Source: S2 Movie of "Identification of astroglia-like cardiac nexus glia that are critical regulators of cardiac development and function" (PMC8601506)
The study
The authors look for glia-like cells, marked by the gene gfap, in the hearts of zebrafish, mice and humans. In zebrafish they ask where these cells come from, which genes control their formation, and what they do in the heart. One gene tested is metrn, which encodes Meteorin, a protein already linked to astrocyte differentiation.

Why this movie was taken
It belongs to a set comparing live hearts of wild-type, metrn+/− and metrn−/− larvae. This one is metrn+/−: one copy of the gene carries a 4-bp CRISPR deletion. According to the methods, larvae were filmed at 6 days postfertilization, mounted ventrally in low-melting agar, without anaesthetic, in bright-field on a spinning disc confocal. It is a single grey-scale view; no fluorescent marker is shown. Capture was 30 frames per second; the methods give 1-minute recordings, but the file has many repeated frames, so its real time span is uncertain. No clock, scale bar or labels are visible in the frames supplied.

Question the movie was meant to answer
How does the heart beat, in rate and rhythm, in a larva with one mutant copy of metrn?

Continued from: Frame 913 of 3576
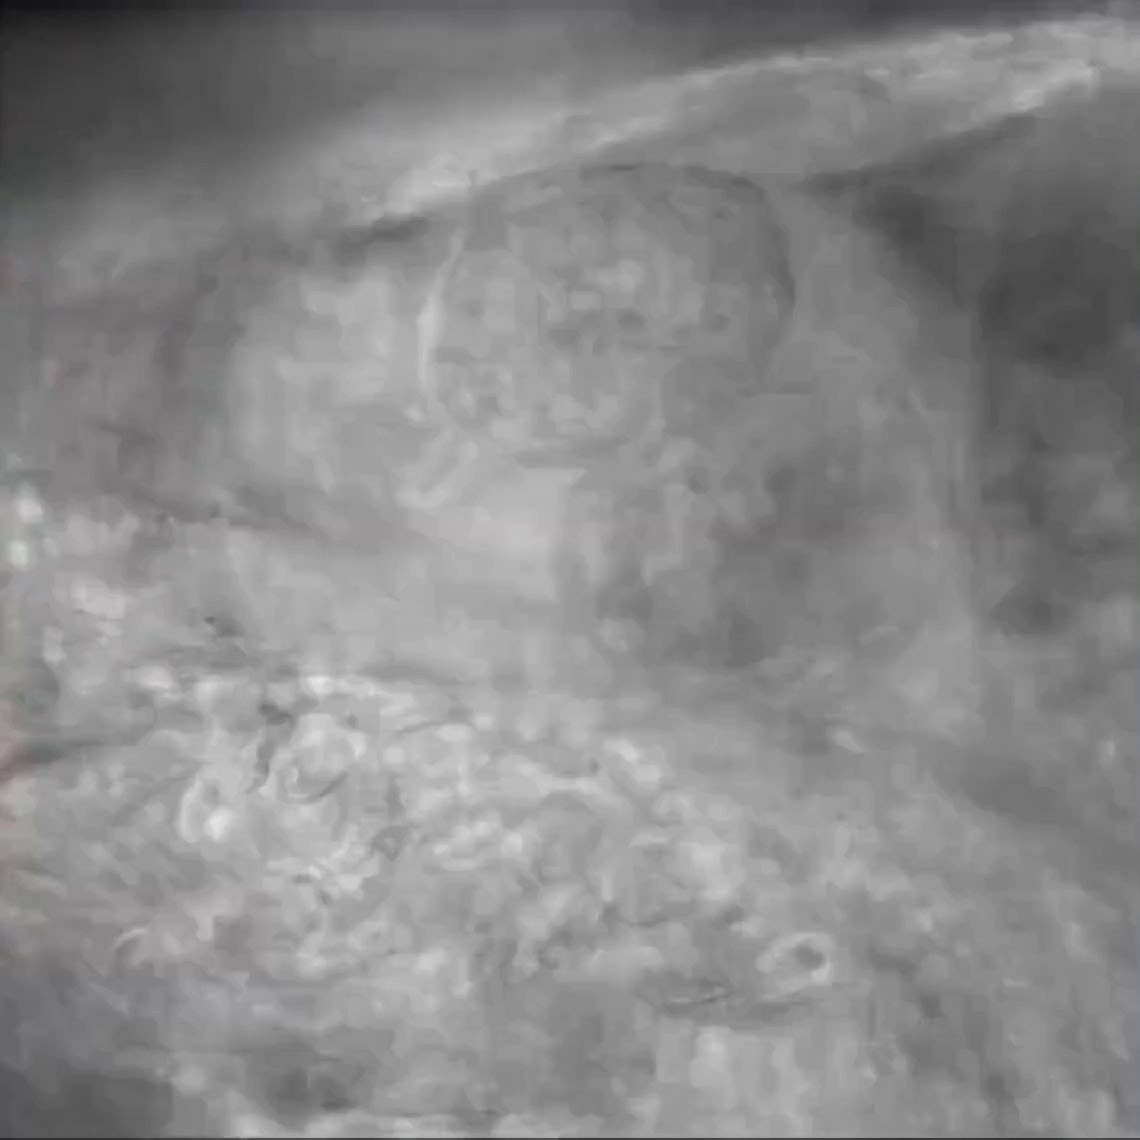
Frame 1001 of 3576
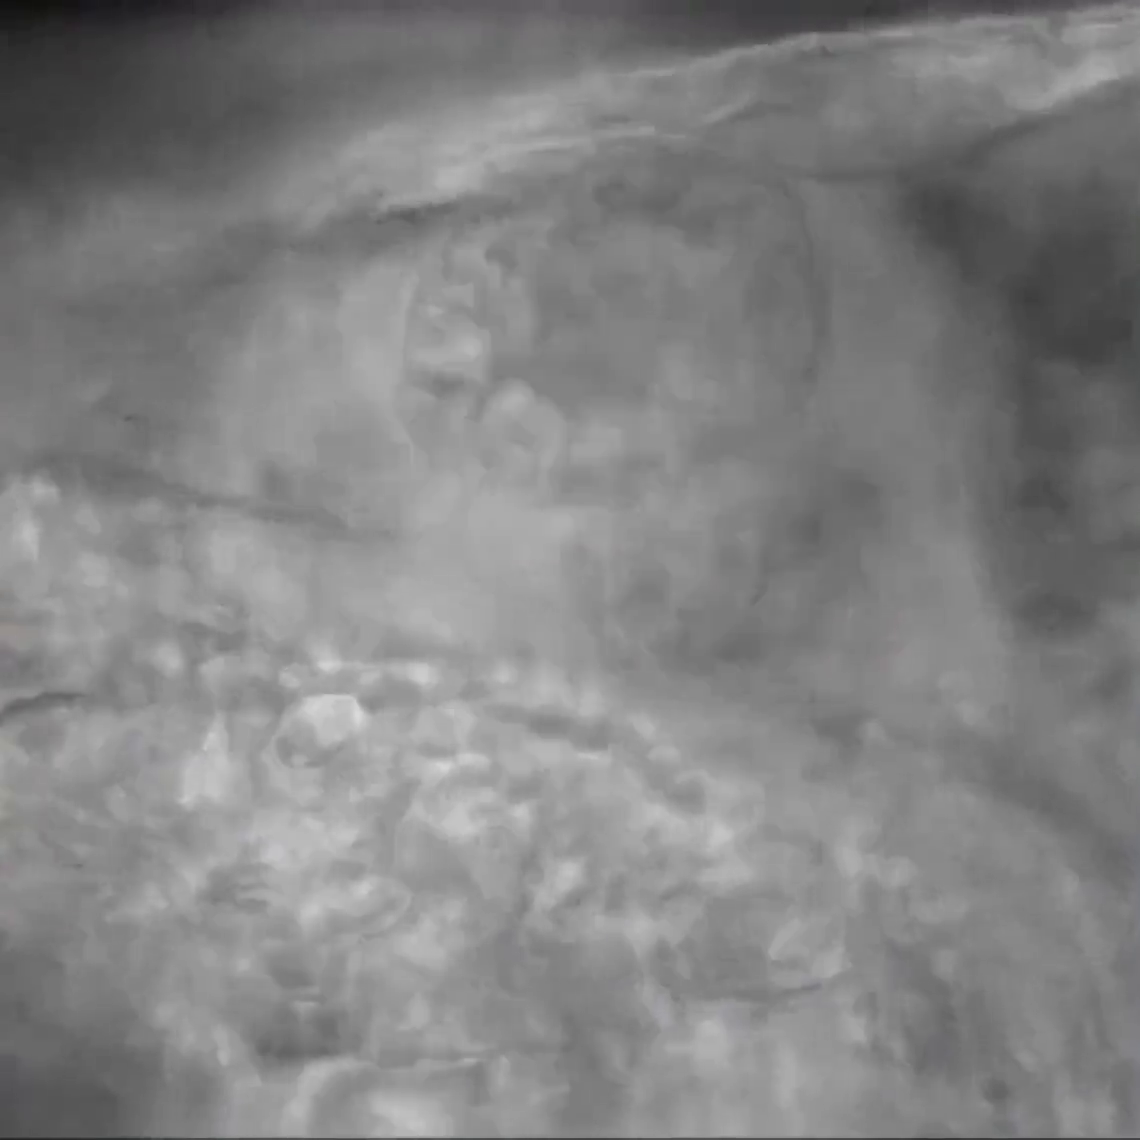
The ventricle is ejecting, and the atrium is refilling beside it. The atrium was a collapsed, pale-edged sac and the ventricle full only a few frames earlier (997). Now the ventricle has narrowed around a smooth lumen and the atrium has darkened with blood. Rounded lumps, probably trabeculae, crowd along the ventricular wall away from the atrium.

Nearly five beats passed. The ventricle was wide beside a faint atrium at 925, 937 and 961, and compact beside a broad, blood-dark atrium at 949, 973 and 991. The narrowing near 943, as the atrium darkened, was early ejection leading to the compact state at 949. At 955 a smooth pale band ringed an opening lumen, as expected when the wall moves outward during filling, and the ventricle was wide by 961.

The ventricle was small from 973 to 991, but one image is repeated in that stretch, so a hidden relaxation is likely.

The 59-frame recurrence of the compact state (913, 973) fits three beats at the usual spacing. Alternating chambers favour conduction, and the beat stays close to regular, with one metrn copy.

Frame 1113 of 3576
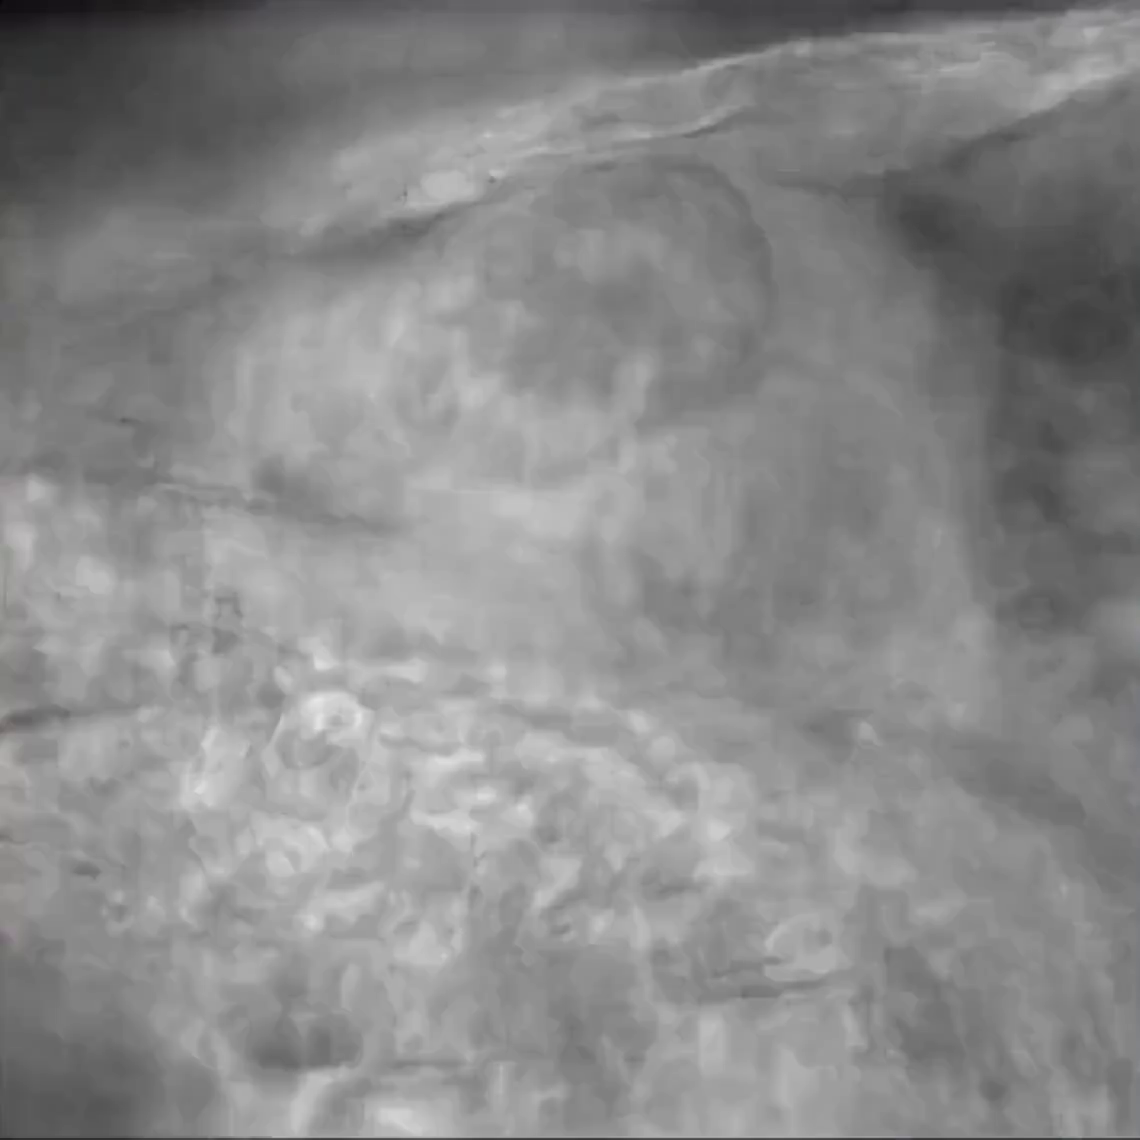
The ventricle is just leaving systole, and the atrium still holds blood. The ventricle was compact, with crowded trabeculae, a few frames earlier (1105). Now a small lumen has opened inside a smooth margin, and the atrium is broad and moderately dark. The smooth, blurred wall is as expected when muscle is moving outward quickly.

Between five and six beats passed. The ventricle was wide beside a faint or collapsed atrium near 1033 to 1039 and at 1057, when a pale ridge between them probably marked bunched atrial or canal muscle. It was compact beside a dark atrium at 1051, 1063 to 1069, 1087 and 1105. At 1093 a smooth band ringed a lumen that was reopening after 1087.

A pale spur at the chamber junction is visible near 1093 and now. It may be canal or valve tissue, but no leaflet is resolved.

The apparently slow emptying from 1038 to 1113 therefore blends several beats, and the usual spacing of about 19 file frames continues. With one metrn copy the chambers stay coordinated, with a compact ventricle seen between successive fillings.

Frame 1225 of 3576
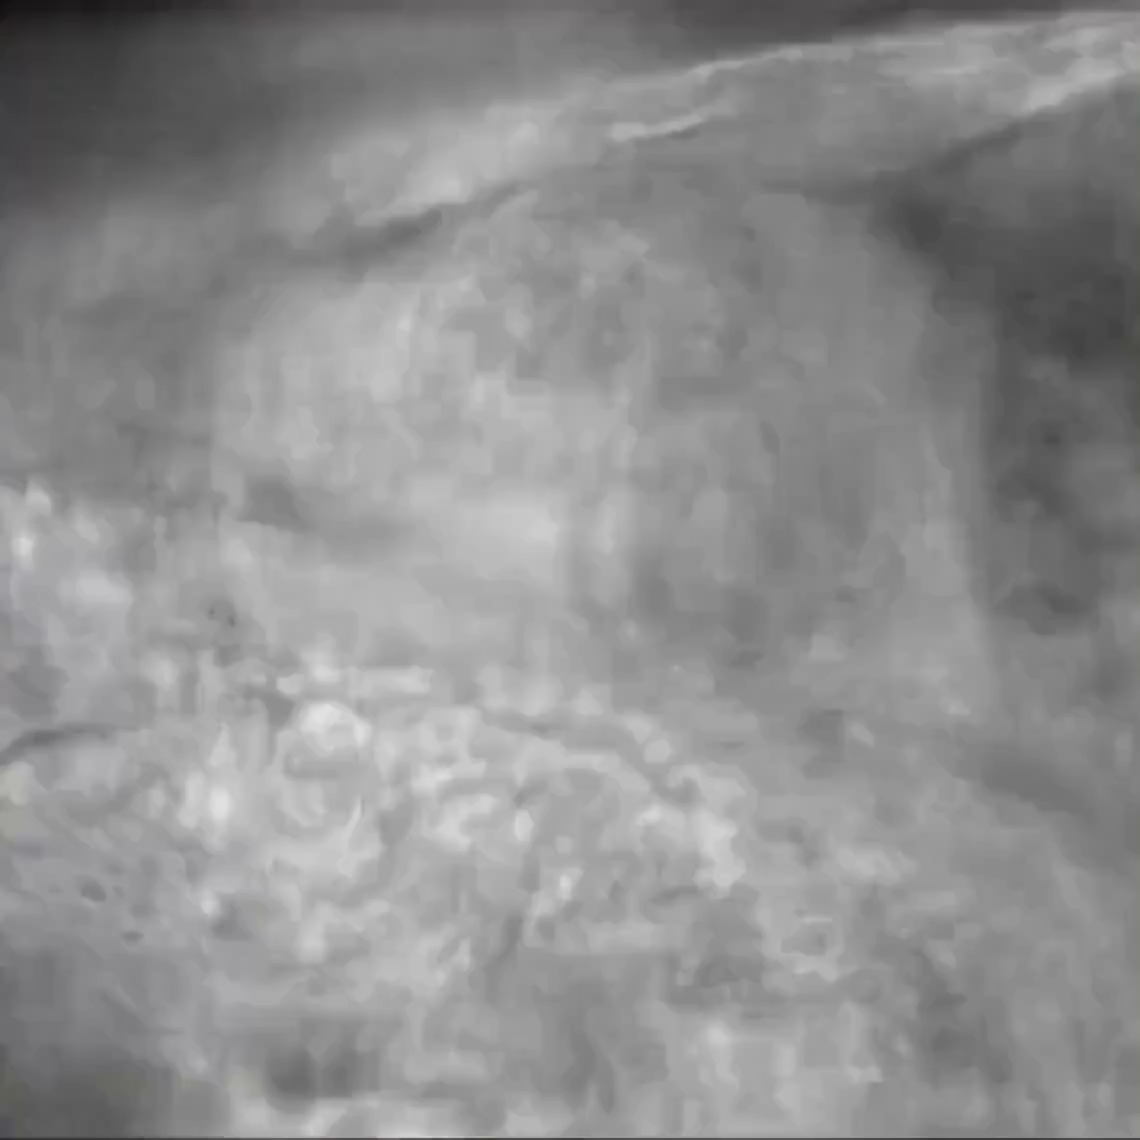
The ventricle has emptied again and the atrium has refilled. The ventricle's muscle is now crowded and indistinct beside a broad, mottled, darker atrium, as at 1147, when a compact ventricle ringed a very small lumen.

About six beats passed. The ventricle was full at 1135, 1153, 1189 and 1213 and compact at 1129, 1147, 1165, 1183, 1201 and 1219. At 1171 a thick smooth band surrounded an opening lumen, just after the compact view at 1165, so the ventricle was filling there. Another smooth lumen at 1207 followed the compact view at 1201 and came before full width at 1213. The 38 frames from 1150 to 1188 hold two beats, with the ejections between them visible.

The pale spur at the junction curves into the ventricle at 1189 and 1207, while the ventricle is filling or full, so its presence need not mean a closed valve.

Both chambers keep alternating with one metrn copy, at the same spacing of about 19 file frames, and no ventricle is held full for longer than one beat here.

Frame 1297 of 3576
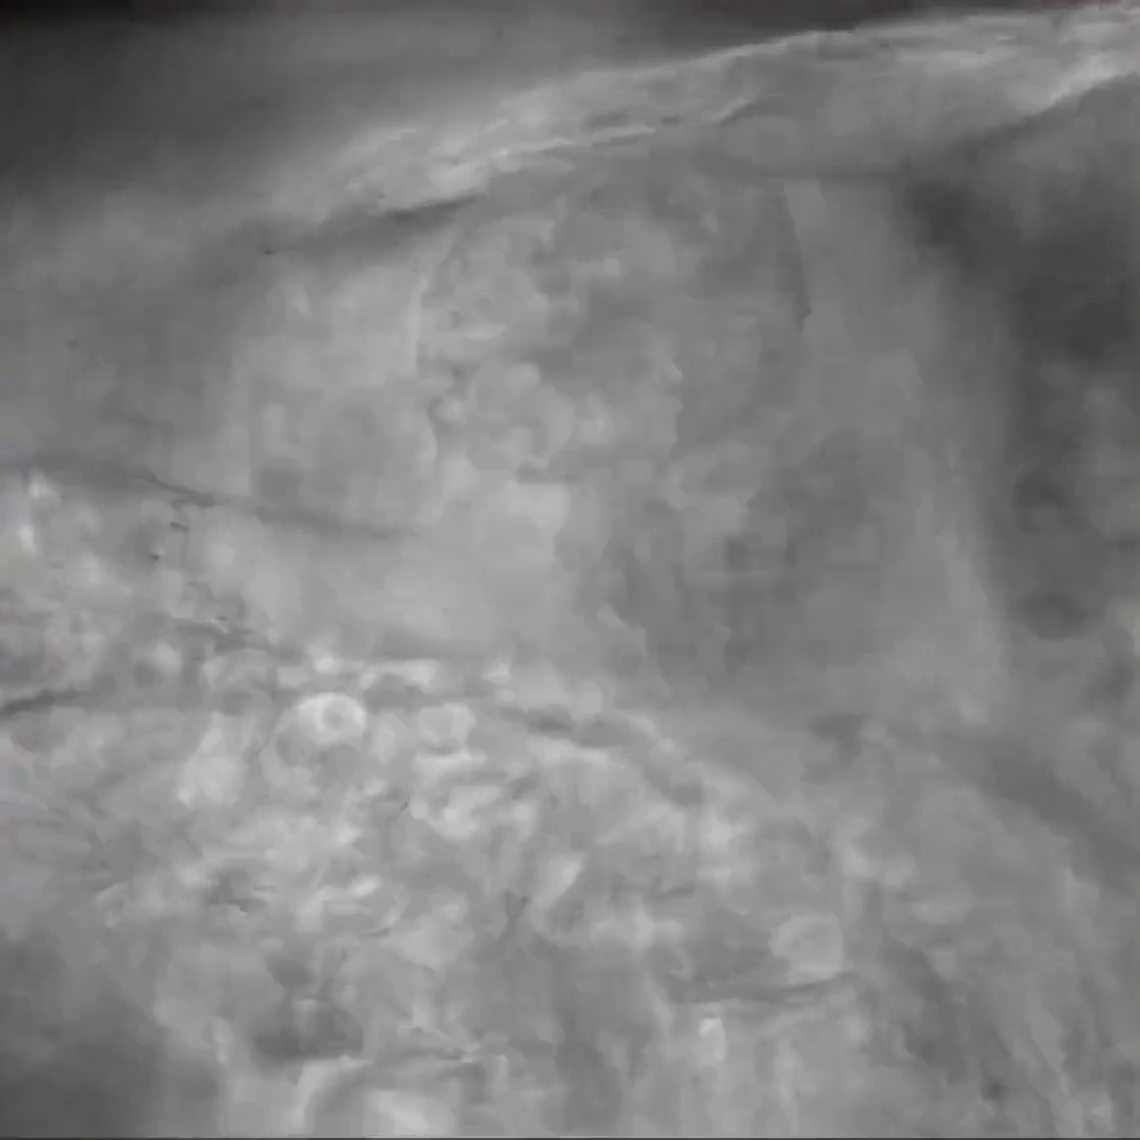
The ventricle has just ejected, and the atrium has refilled. Only a few frames earlier the ventricle was wide (1291), after the atrium had collapsed to a pale-edged sac beside a full ventricle (1285); the ventricle has since narrowed beside a broad, dark atrium.

About four beats passed. At 1267 the ventricle was full beside a collapsed atrium. At 1273 the atrium had darkened while the ventricle ringed a smooth lumen, and at 1279 the ventricle was compact. The open ventricle beside a dark atrium at 1273 was therefore early ejection with atrial refilling, and it gives no support to filling before atrial contraction. At full width, trabeculae stand out along the wall away from the atrium.

The ventricle was small in every view from 1237 to 1261, beside a rounded, granular, dark atrium probably packed with blood cells, so one relaxation seems to be missing. One image is repeated there (1237 and 1243), so a capture stutter probably explains it, although a single pause would look the same. Otherwise the chambers remain coordinated, at the usual spacing, with one metrn copy.

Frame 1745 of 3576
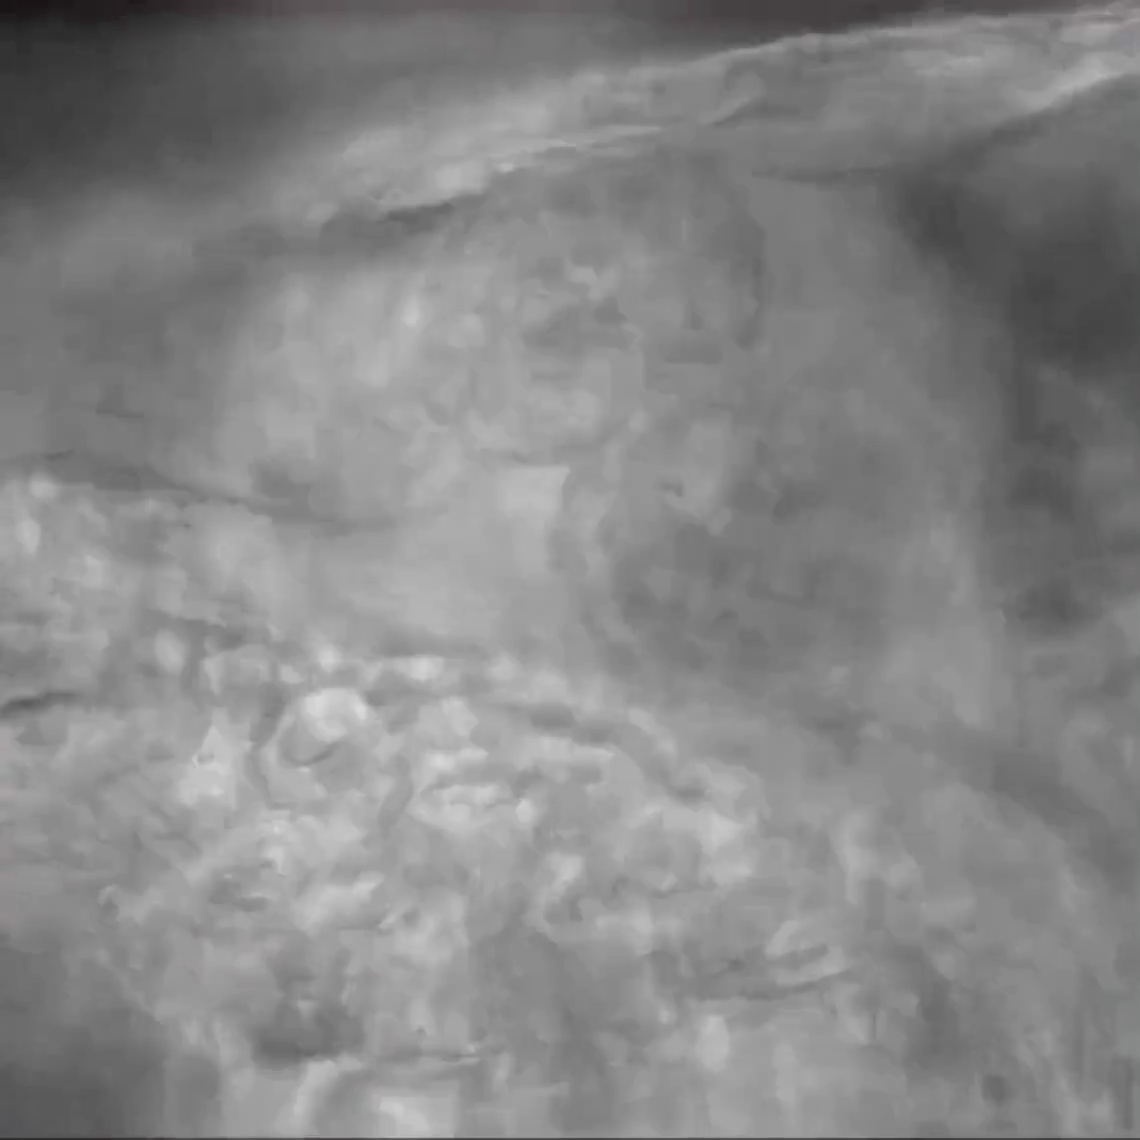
The heart is still pumping in alternation. The ventricle has just ejected, and its muscle is crowded around little remaining lumen, while the atrium has refilled into a broad, granular sac, probably packed with blood cells.

About 23 beats passed over this longer interval. Near 1447 the ventricle was open, with trabeculae lining its far wall, while the atrium was rounded and dark. It had been full beside a faint atrium at 1441 and was compact by 1453, so both chambers held blood because the atrium refills while the ventricle ejects. At 1519 and 1597 the ventricle was at its widest beside a shrunken, pale-edged atrium, as expected after atrial contraction.

The views 75 frames apart sample different beats, nearly four beats apart, so they only look like one slow cycle. The spacing stays near 19 file frames per beat throughout, about three beats a second if the file spans one minute.

The ventricle's full and emptied states resemble earlier ones, so with one metrn copy it shows no obvious progressive dilation or weakening. No ventricle stays full long enough here to suggest a blocked beat.

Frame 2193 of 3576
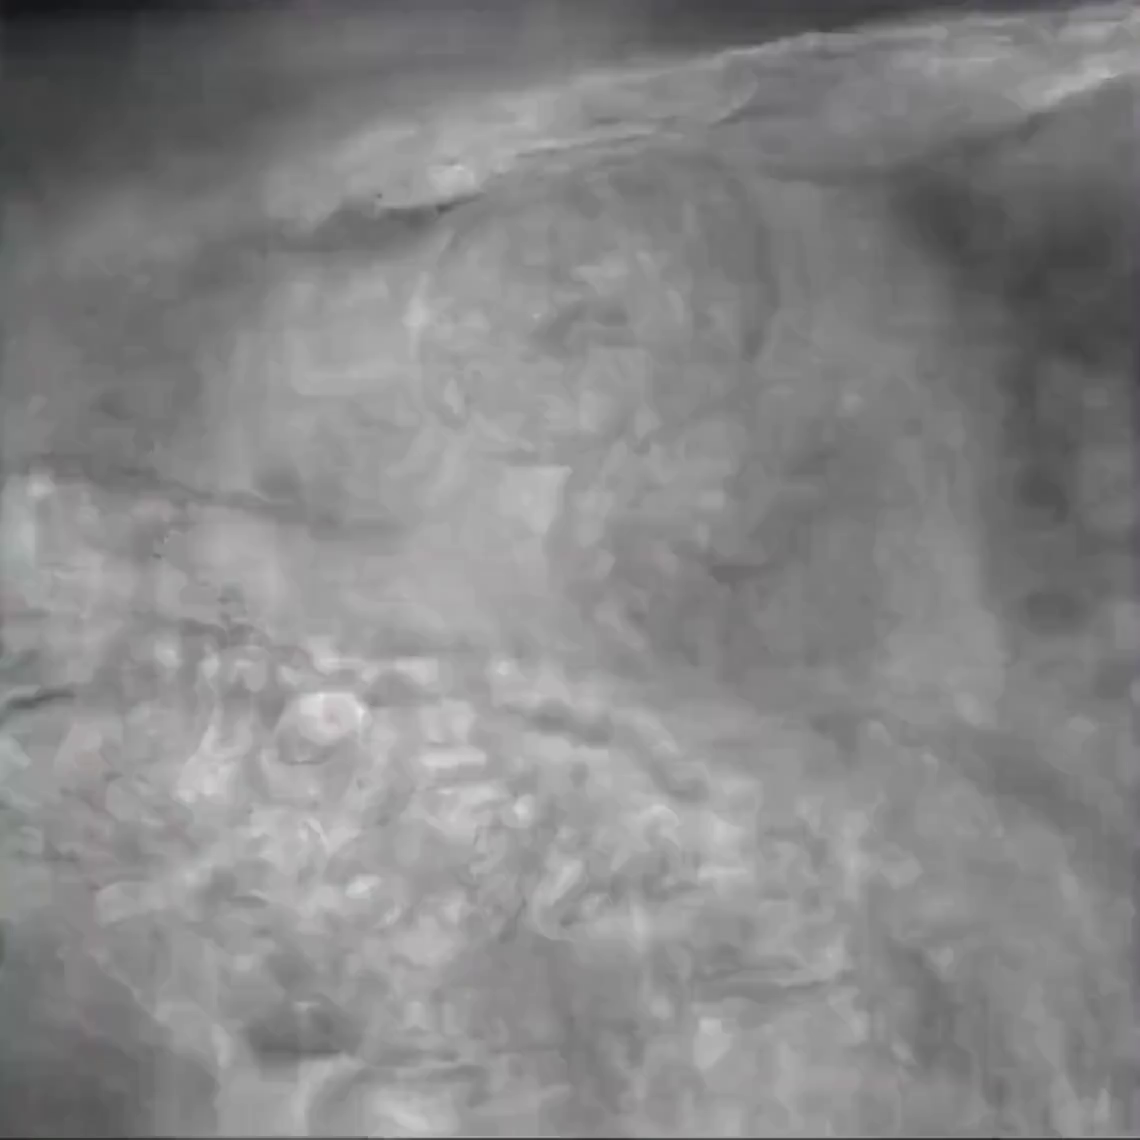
The ventricle has finished another ejection, its muscle crowded around a remnant of lumen, while the atrium has partly refilled into a mottled sac. The ventricle was similarly compact beside a broad, dark atrium near 1819 and 1897. At 1969 it was full, with trabeculae lining its far wall, and the atrium had shrunk to a pale-edged sac after contracting.

Near 2041 and 2119 a smooth pale band ringed the ventricle's large lumen while the atrium was losing its blood. At 2113 the ventricle had been compact, and at 2125 it was wider still, so these bands mark rapid filling, with the wall blurred as it moves outward. Ejection looks different: at 2107 trabeculae were distinct around a narrowing lumen as the atrium darkened.

The ventricle showed no compact state from 2023 to 2047, slightly longer than a beat. One image is repeated there, so an ejection was probably hidden, but a single blocked beat cannot be excluded.

About 23 beats passed at nearly the same spacing. With one metrn copy the alternation is steady, and full and emptied ventricles look as before.

